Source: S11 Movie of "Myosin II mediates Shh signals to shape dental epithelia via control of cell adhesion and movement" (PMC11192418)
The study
The authors use genetics, cultured embryonic mouse jaws and live imaging to ask how signalling molecules and the motor protein myosin II influence the shape of the tooth epithelium and the behaviour of its cells.

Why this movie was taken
It is one of a set comparing cell movement in incisor buds under different drugs. This sagittal slice of embryonic mandible (about E13.0) was treated with cyclopamine, which inhibits Shh signalling, plus SC79, which activates AKT. Membranes carry the Cre reporter mTmG: green where Cre has acted (driven in epithelium by K14-CreER), red where it has not. Dots and lines are tracked cells in the posterior epithelium; anterior is probably left, as in the paper's sections. Track colour gives cell displacement, 0 (blue) to 30 µm (red). Single panel, two-photon, one image every 5 min; printed clock (read as h:min) 00:00 to 04:55. Scale bar 20 µm.

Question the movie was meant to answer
How do posterior epithelial cells of the incisor bud move, if at all, when Shh signalling is inhibited and AKT is activated?

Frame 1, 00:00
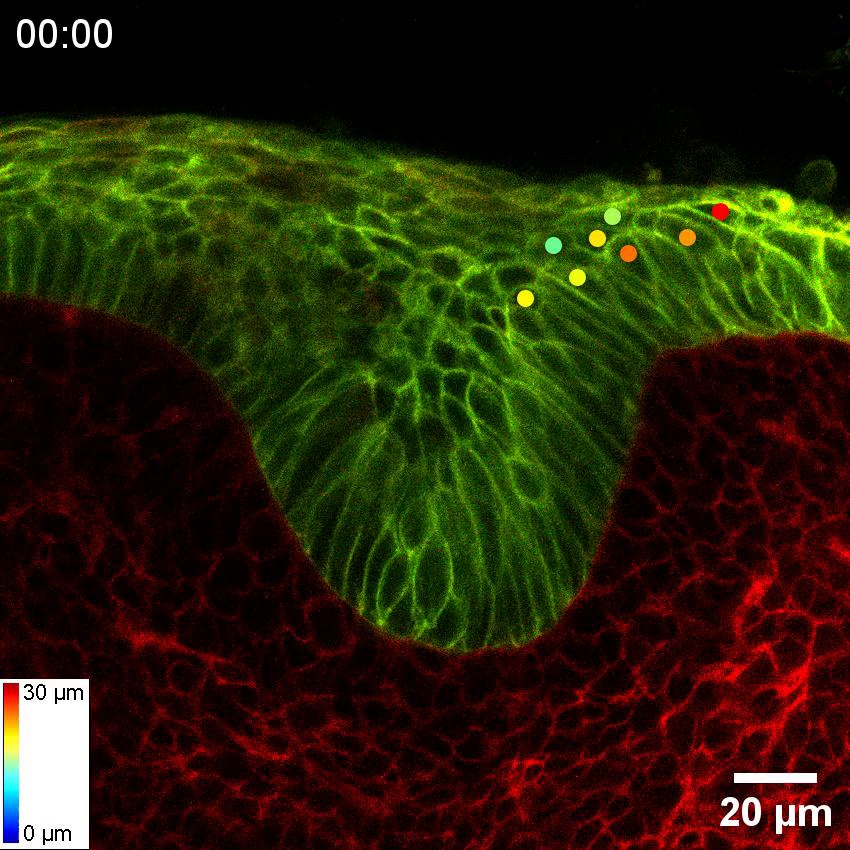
The incisor bud is a stratified epithelium folded into the jaw mesenchyme. Nearly all its cells carry the recombined K14-CreER membrane reporter, while the mesenchyme keeps the unrecombined one, so the boundary between them is sharp. Tall basal cells line that boundary and fan around the bud tip; smaller, rounder suprabasal cells fill the core, and flattened cells cover the oral surface.

A bud deepens and narrows through proliferation, but also through cells changing shape, exchanging neighbours and moving. In other work on molars, suprabasal cells converge and intercalate, and their contraction bends the epithelium inward (PMC4784948); blocking Shh with cyclopamine left molar buds shallower and wider, probably by impairing such rearrangement (PMC4760321). Here cyclopamine blocks Smoothened, and so the response to Shh, while SC79 activates AKT, which can influence actomyosin and adhesion. The test is whether active AKT lets posterior cells move despite the Shh block.

At time zero the bud is already well formed, reaching roughly 75 µm below the posterior shoulder, with intact cell outlines. Eight tracked cells sit in the upper posterior epithelium, between the basal layer and the surface. Their displacement colours, already mid-scale to near 30 µm, presumably summarise the whole tracks, because no movement has yet been shown. Direction, and any drug effect, remain to be seen.

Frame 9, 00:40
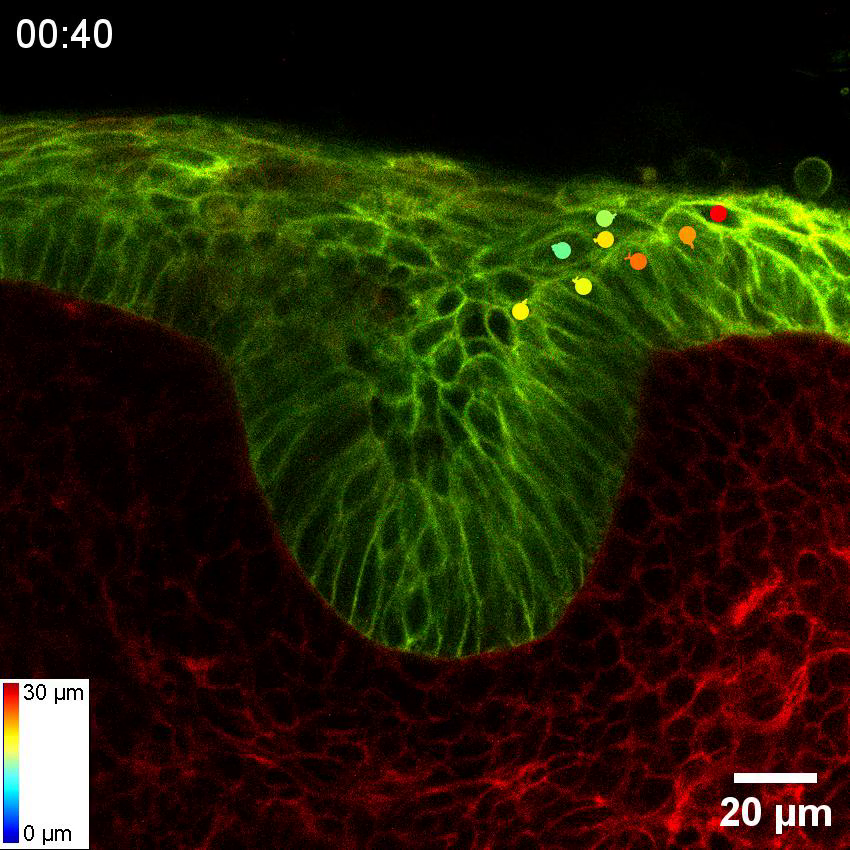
The posterior epithelial cells jostle but do not yet stream. Over 40 minutes the eight tracked cells end only about 0.5 to 3 µm from where they began, in mixed directions: several shift slightly posteriorly and deeper, the deepest-placed one heads inward toward the core, and a superficial neighbour edges anteriorly. Steps this small could include tissue deformation or focal drift, so they do not yet show AKT rescuing movement. The track colours have not changed, confirming that they encode whole-track displacement and that most travel lies ahead.

The bud is still proliferating despite the drugs. A cell near its tip rounds up and has split by 00:20 into two daughters, stacked roughly along the tall axis of the surrounding cells; they then lose their roundness. A posterior neighbour also rounds and probably divides.

The anterior wall steepens and its shoulder sharpens. The neck narrows by only 2–3 µm at shoulder level, while the lower half of the bud widens by about 3–4 µm as its anterior wall bulges outward; the tip sinks only about 1 µm. The anterior oral epithelium also shifts 2–3 µm toward the bud. Actomyosin-driven cell shape change or mesenchymal pressure could explain this; the tracks cannot distinguish them.

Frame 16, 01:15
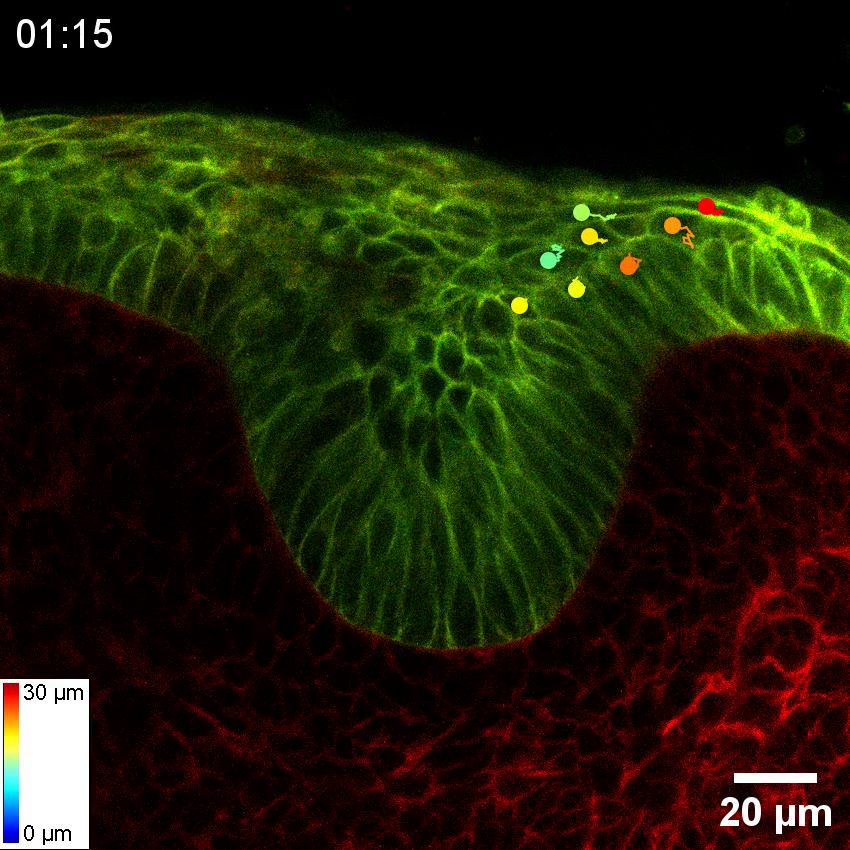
The posterior cells begin to move in a common direction: the mixed jostling gives way to anterior travel, toward the tissue above the bud. Over 35 minutes, the more superficial tracked cells advance about 3.5 to 5.5 µm, while the two deepest shift only 1 to 2 µm. The posterior mesenchymal shoulder does not follow them, so simple slice drift is unlikely. Upper cells seem to be sliding past deeper neighbours, although a shear of the whole upper layer would look similar.

Their paths differ. One superficial cell moves fairly steadily, another zigzags toward the surface before turning anteriorly, and a third moves anteriorly and deeper. Such irregular paths fit cells repeatedly remaking contacts, probably through actomyosin and adhesion that AKT could influence. With Shh response blocked, this hints that AKT permits movement, but only comparison with cyclopamine alone can show rescue.

The bud does not deepen, and its neck narrows no further, so this motion is not yet accompanied by invagination.

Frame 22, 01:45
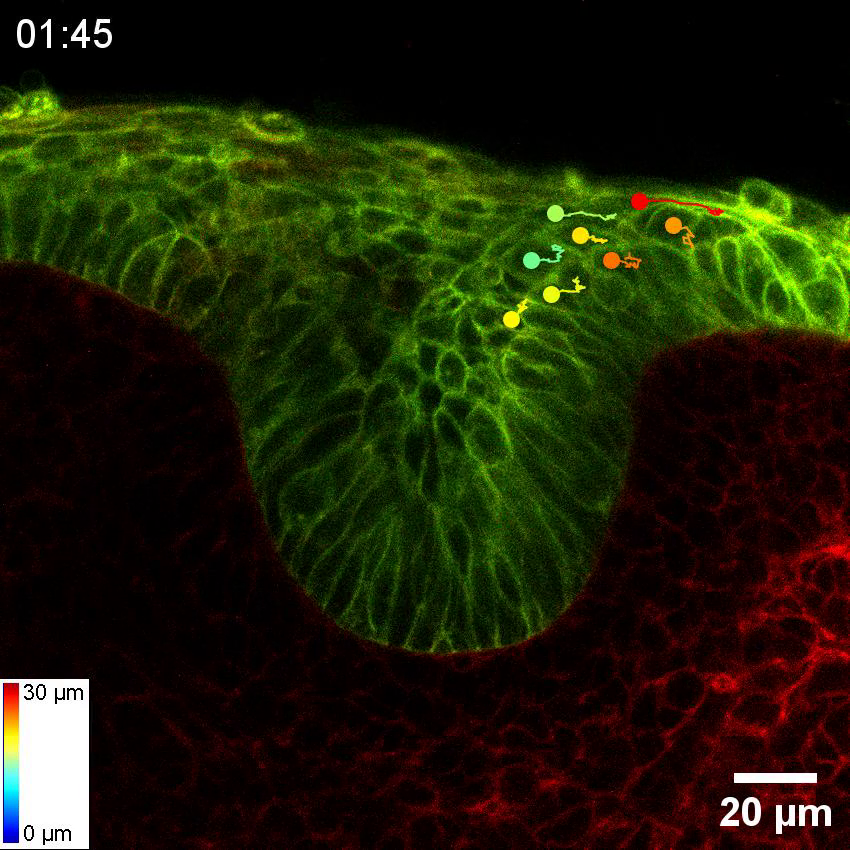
The posterior cells are now moving anteriorly and toward the bud core as individuals at very different speeds. The most superficial tracked cell leads, advancing about 16 µm in 30 minutes in uneven steps, fastest near 01:30–01:35 and then slowing. It passes over a tracked cell just beneath it that makes no net progress, while the mesenchymal shoulder nearly stays put. The two deeper cells that lagged before join in: one moves about 6 µm anteriorly, the other about 4 µm inward and deeper, and the cells between them and the surface cover 2–6 µm. Because speed no longer falls off with depth, simple shear of the upper layer explains this poorly; neighbour exchange, probably powered by actomyosin and contact remodelling, fits better.

Beside the deepest tracked cell, a suprabasal cell rounds up by 01:20–01:25 and is gone by 01:45, probably through division, which may locally loosen packing.

The anterior side moves too. The anterior shoulder lifts about 3–4 µm and the oral epithelium over it slides 2–3 µm posteriorly, so epithelium from both sides converges on the bud. The tip stays at the same depth, so the bud gains height only on its anterior side.

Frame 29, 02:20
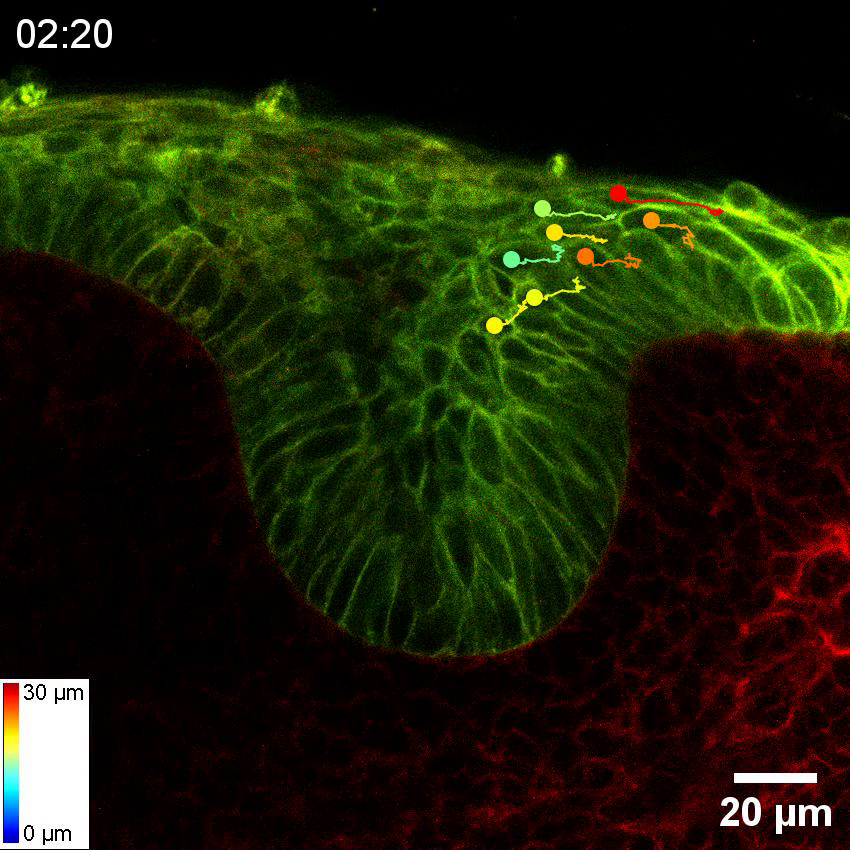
The posterior cells now advance as a cohort, anteriorly and toward the tissue above the bud core. All eight travel about 3.5–6 µm in 35 minutes, fairly steadily. The superficial leader slows to the pace of the others, and the cell beneath it, previously stalled, moves about 5 µm. Upper cells drift slightly toward the surface while the two deepest move inward and deeper, so the group fans out; the oral surface above the bud itself rises 2–3 µm, so part of the upward drift is probably tissue lifting.

This uniformity gives less evidence of neighbour exchange than the last interval did. The posterior shoulder also shifts anteriorly by roughly 2 µm, so part of the motion is probably tissue deformation. The deeper walls do not follow: they move slightly apart, widening the lower bud by about 3 µm. Most cells also outpace the shoulder, which favours an active epithelial contribution, perhaps through coordinated actomyosin pulling or crowding from behind.

In the anterior wall, a cell rounds up by 01:50 and splits around 02:00 into daughters stacked roughly along the wall, which would lengthen it rather than add layers. The tip sinks by only about 1 µm, but the anterior shoulder rises another 2–3 µm, so the bud is deepening mainly by lifting of its anterior lip.

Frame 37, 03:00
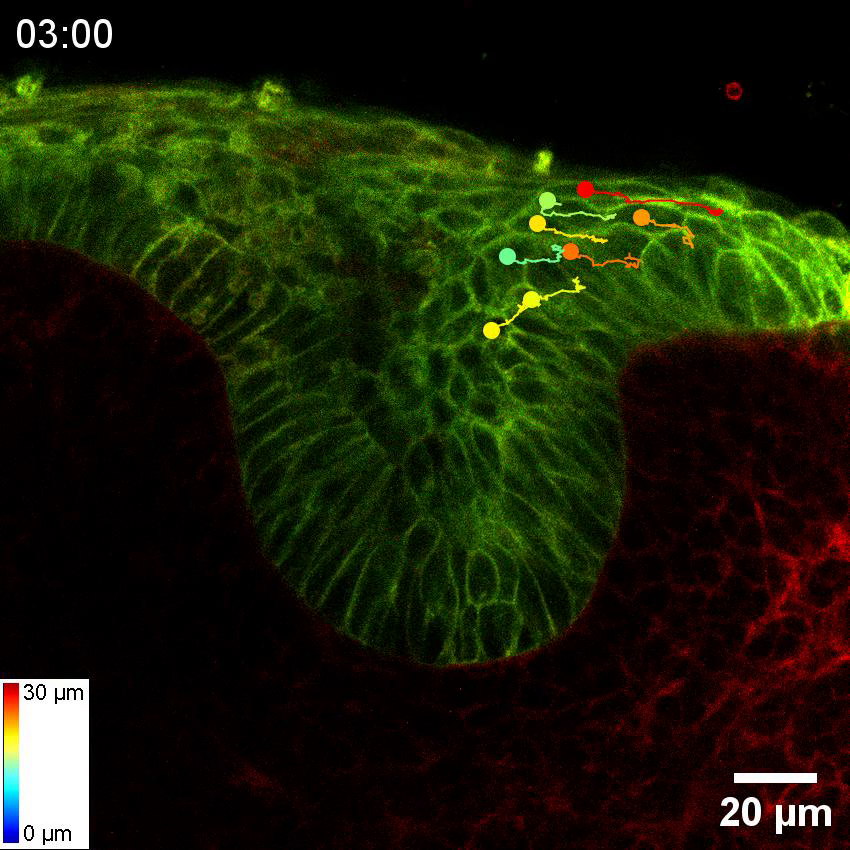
The posterior cells lose their cohort-like uniformity and slide past one another again. The superficial leader advances about 8 µm anteriorly, mostly after 02:40. Another upper cell reverses by about 4 µm until 02:40, then turns anteriorly again, while the cell just beneath it advances nearly 5 µm and overtakes it. Opposite movements by close neighbours are hard to attribute to uniform tissue drift and favour contact remodelling, probably powered by actomyosin. The two deepest cells almost stall, moving only about 1 µm. The posterior shoulder shifts anteriorly by 2–3 µm, so deformation still adds to the slower tracks.

The bud tip now begins to sink measurably, by about 2 µm, while the anterior shoulder rises about 3 µm more. A slight change of optical plane could contribute, and the stalled deep tracked cells do not obviously drive it. Near the tip a cell rounds up by 02:45 and has split by 02:55 into daughters stacked along the tall axis, which would add cells across the epithelium's thickness there.

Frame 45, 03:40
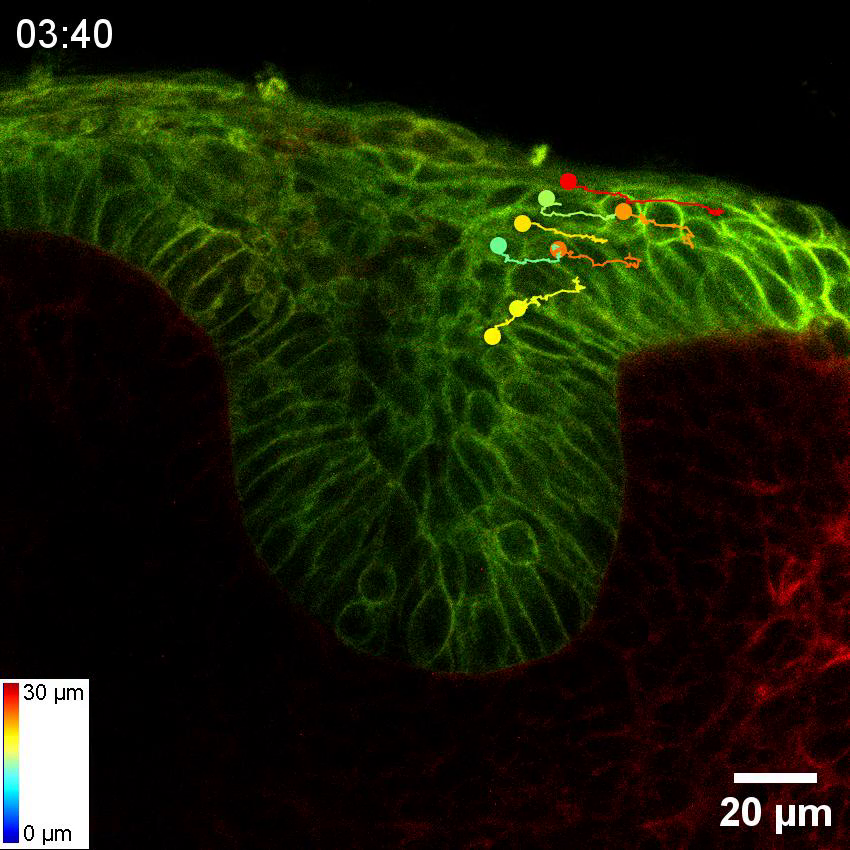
The posterior cells keep moving anteriorly, but more slowly and unevenly. The superficial leader covers about 5 µm, mostly between 03:05 and 03:15, while its neighbour stalls. The upper of the two deepest cells resumes, going about 4 µm inward and deeper as the other sinks only 1–2 µm. Tracked cells just above them move anteriorly or toward the surface, so the group again fans out, as expected if cells trade neighbours rather than shift as a sheet. From the other side, the anterior oral epithelium slides 3–4 µm posteriorly, so both flanks close on the bud.

One apparent advance probably reflects division: the rearmost tracked cell barely progresses, rounds up by 03:30, then its track jumps about 5 µm forward by 03:40 beside a second small cell, probably its sister. Division along the surface would also spread cells anteriorly.

The tip sinks about 2 µm more and the anterior shoulder rises 2–3 µm, so deepening now accompanies movement, although cause is unproven. Near the tip, a cell rounds by 03:20 and splits by 03:35 into daughters stacked along the tall axis; another rounds up more posteriorly. Proliferation therefore continues despite the Shh block, as in molar explants, where cyclopamine did not significantly change BrdU labelling (PMC4760321).

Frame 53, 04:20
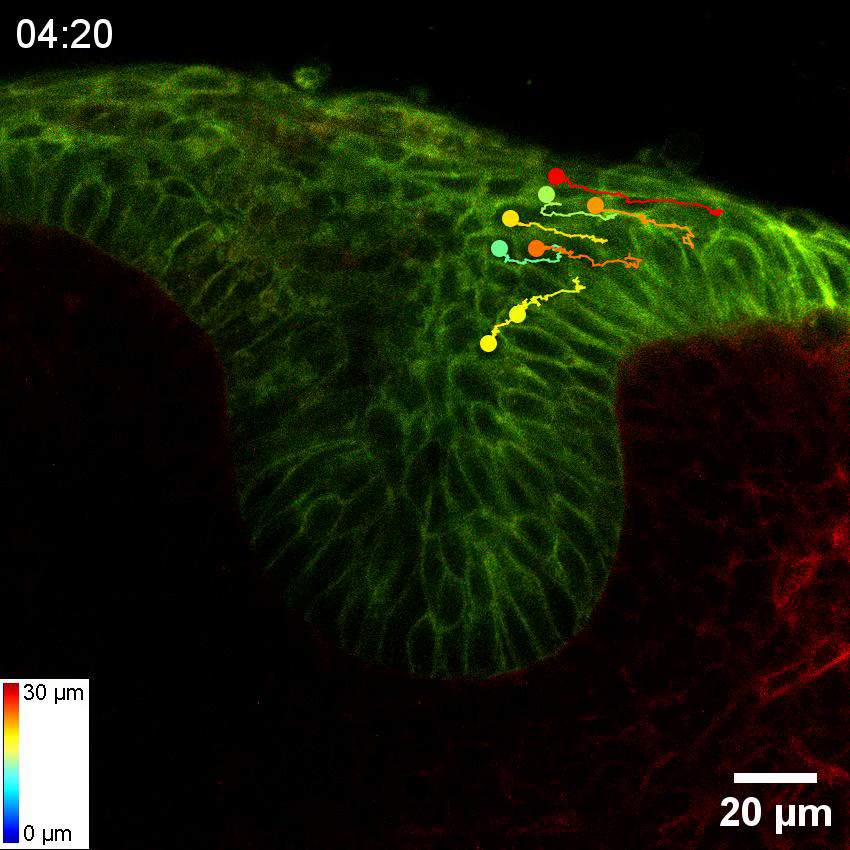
The posterior cells slow, and trailing cells close up on those ahead. The rearmost track goes about 7 µm, but it now follows a probable daughter of the division at 03:40, and about 5 µm of this comes in the 15 minutes after the split, so daughters spreading apart along the surface probably supply part of it. The trailing cell below it, which shows no division, moves about 5.5 µm, mainly by 04:00. The cells directly in front of each shift only about 1 µm or less, so both gaps shrink by roughly 6 µm. Between the two rows, another leading cell still advances about 3 µm, as does the superficial leader. The posterior shoulder barely moves, which again argues against simple drift. Crowding ahead may slow some front cells, with trailing ones wedging between neighbours, though local tissue compression would also fit.

The two deepest cells sink 1–2 µm, but the tip hardly descends and the anterior shoulder rises only about 1 µm, so the recent deepening has nearly paused. Outlines change partly because the optical plane shifts.

Proliferation continues: a rounded tip cell has split by 04:00 into daughters stacked along the tall axis, and another rounds up in the anterior wall by 03:55 and is replaced by two small round cells by 04:10, probably its daughters.

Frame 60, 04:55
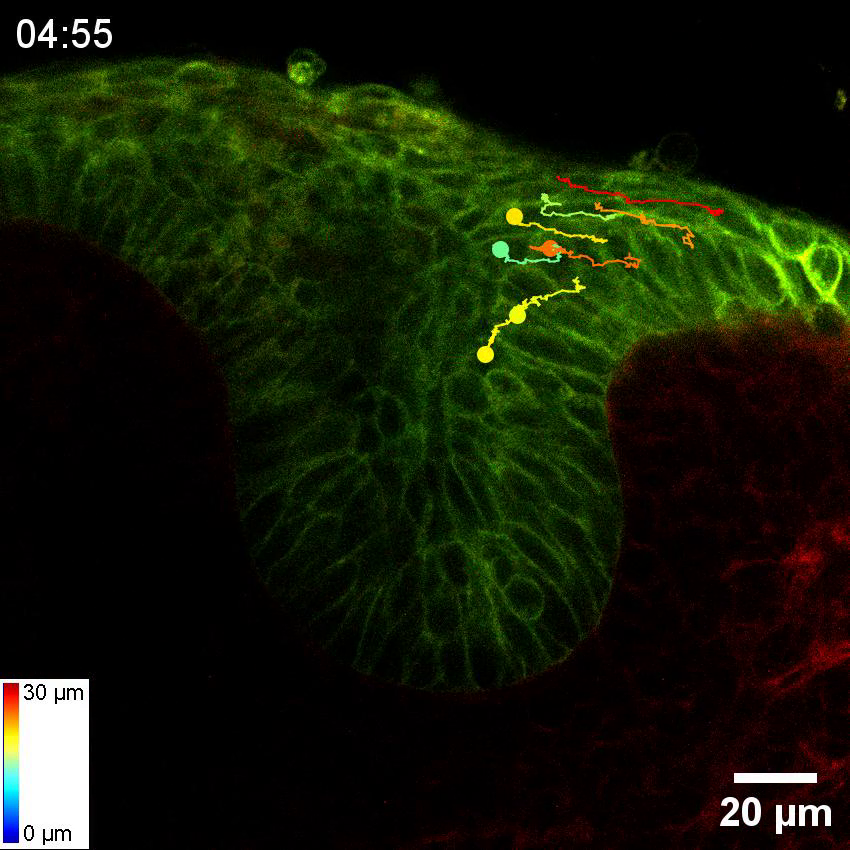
The posterior cells have largely stopped advancing. Of the five still tracked at the end, two stay nearly in place and one slips back about 1 µm. Another makes little net progress, then retreats about 3 µm in the last five minutes, which may be contact recoil, a tracking step or a focal shift. Only the deepest still moves inward, sinking 2–3 µm. The three most superficial tracks end between 04:20 and 04:30, so those cells' later behaviour is unknown.

The bud tip descends about 3 µm, mostly late, and the posterior shoulder rounds inward by about 2 µm. Deepening thus resumes without upper-cell advance, though changing outlines suggest the optical plane shifts too. Cells round up near the tip and in the posterior oral epithelium, probably entering mitosis.

Overall, seven posterior cells ended about 13–24 µm, and the leader roughly 40 µm, from their starts, anteriorly or inward despite the Shh block. The posterior mesenchyme beside the shoulder moved by only about 2 µm, so drift of the slice cannot account for this. That fits AKT supporting motility, probably through actomyosin and adhesion, but attributing it to SC79 requires the cyclopamine-only movie.

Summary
The incisor bud is a layered epithelium set in mesenchyme. Tall basal cells line its edge, rounder suprabasal cells fill its core and flattened cells cover the oral surface. Cell division, neighbour exchange and tissue bending can all reshape it. Here cyclopamine should block the Shh response while SC79 activates AKT.

Posterior cells jostled until about 00:40, then began moving anteriorly by 01:15. The superficial leader advanced about 16 µm between 01:15 and 01:45. The cells then moved as a cohort until 02:20, slid past one another until about 03:40, closed up from behind by 04:20 and largely stopped by 04:55. The two deepest tracked cells turned inward and down toward the core. From the other side, the anterior oral epithelium slid roughly 11–14 µm posteriorly, so both flanks converged on the bud.

Cells kept dividing throughout. The bud tip sank about 10 µm, mostly after 02:20, and the posterior shoulder moved inward by roughly 8 µm. The anterior shoulder rose about 13–17 µm, mostly between 01:15 and 03:40, and the oral surface above the bud rose with it. Sinking of the tip thus lagged behind the onset of cell movement, but lifting of the anterior lip did not, although shifts of optical plane limit precision.

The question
Posterior cells do move: upper ones anteriorly toward the tissue above the bud, deeper ones inward and down. Seven tracked cells ended about 13–24 µm from their starts, and the leader about 40 µm. The movie answers clearly whether and where they move; 01:15, 02:20 and 03:40 show it best.

It answers only partly how they move. Unequal speeds, overtaking and reversals favour neighbour exchange, but the shoulder's shift means tissue deformation contributes, perhaps substantially in slower cells. The companion movies support rescue: tracked cells ended about 15–35 µm from their starts, all anteriorly, in the ethanol control, but only about 3–17 µm, in mixed directions, with cyclopamine alone. Activated AKT therefore probably restores motility when Shh signalling is blocked. These are single explants with chosen cells, and proof needs replicates and evidence that both drugs acted.

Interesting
1. The bud becomes more bulbous: its neck narrows by roughly 10 µm at shoulder level, mostly from the posterior side, while its middle widens by about 15 µm between 00:00 and 04:55. Suprabasal contraction or mesenchymal pressure could cause this. I am fairly sure of the change in this plane, but not of its cause. Imaging in 3D, with laser cuts across the neck or mesenchyme, would test it.

2. Four tip cells divide with daughters stacked along the tall axis, by 00:20, 02:55, 03:35 and 04:00. This could add cells across the epithelium's thickness and aid deepening, unless daughters re-enter the basal layer, as described for a companion movie. I am moderately sure of the orientation, since one plane shows only part of the spindle. Spindle imaging and lineage tracing in 3D, with and without each drug, would test it.

3. The superficial leader advances in bursts over slower cells beneath. Surface cells may have weaker adhesion or pulsed myosin activity. I am moderately sure of the bursts, but tracking error could exaggerate them. Mosaic labelling with a myosin reporter, plus myosin inhibition, would test this.

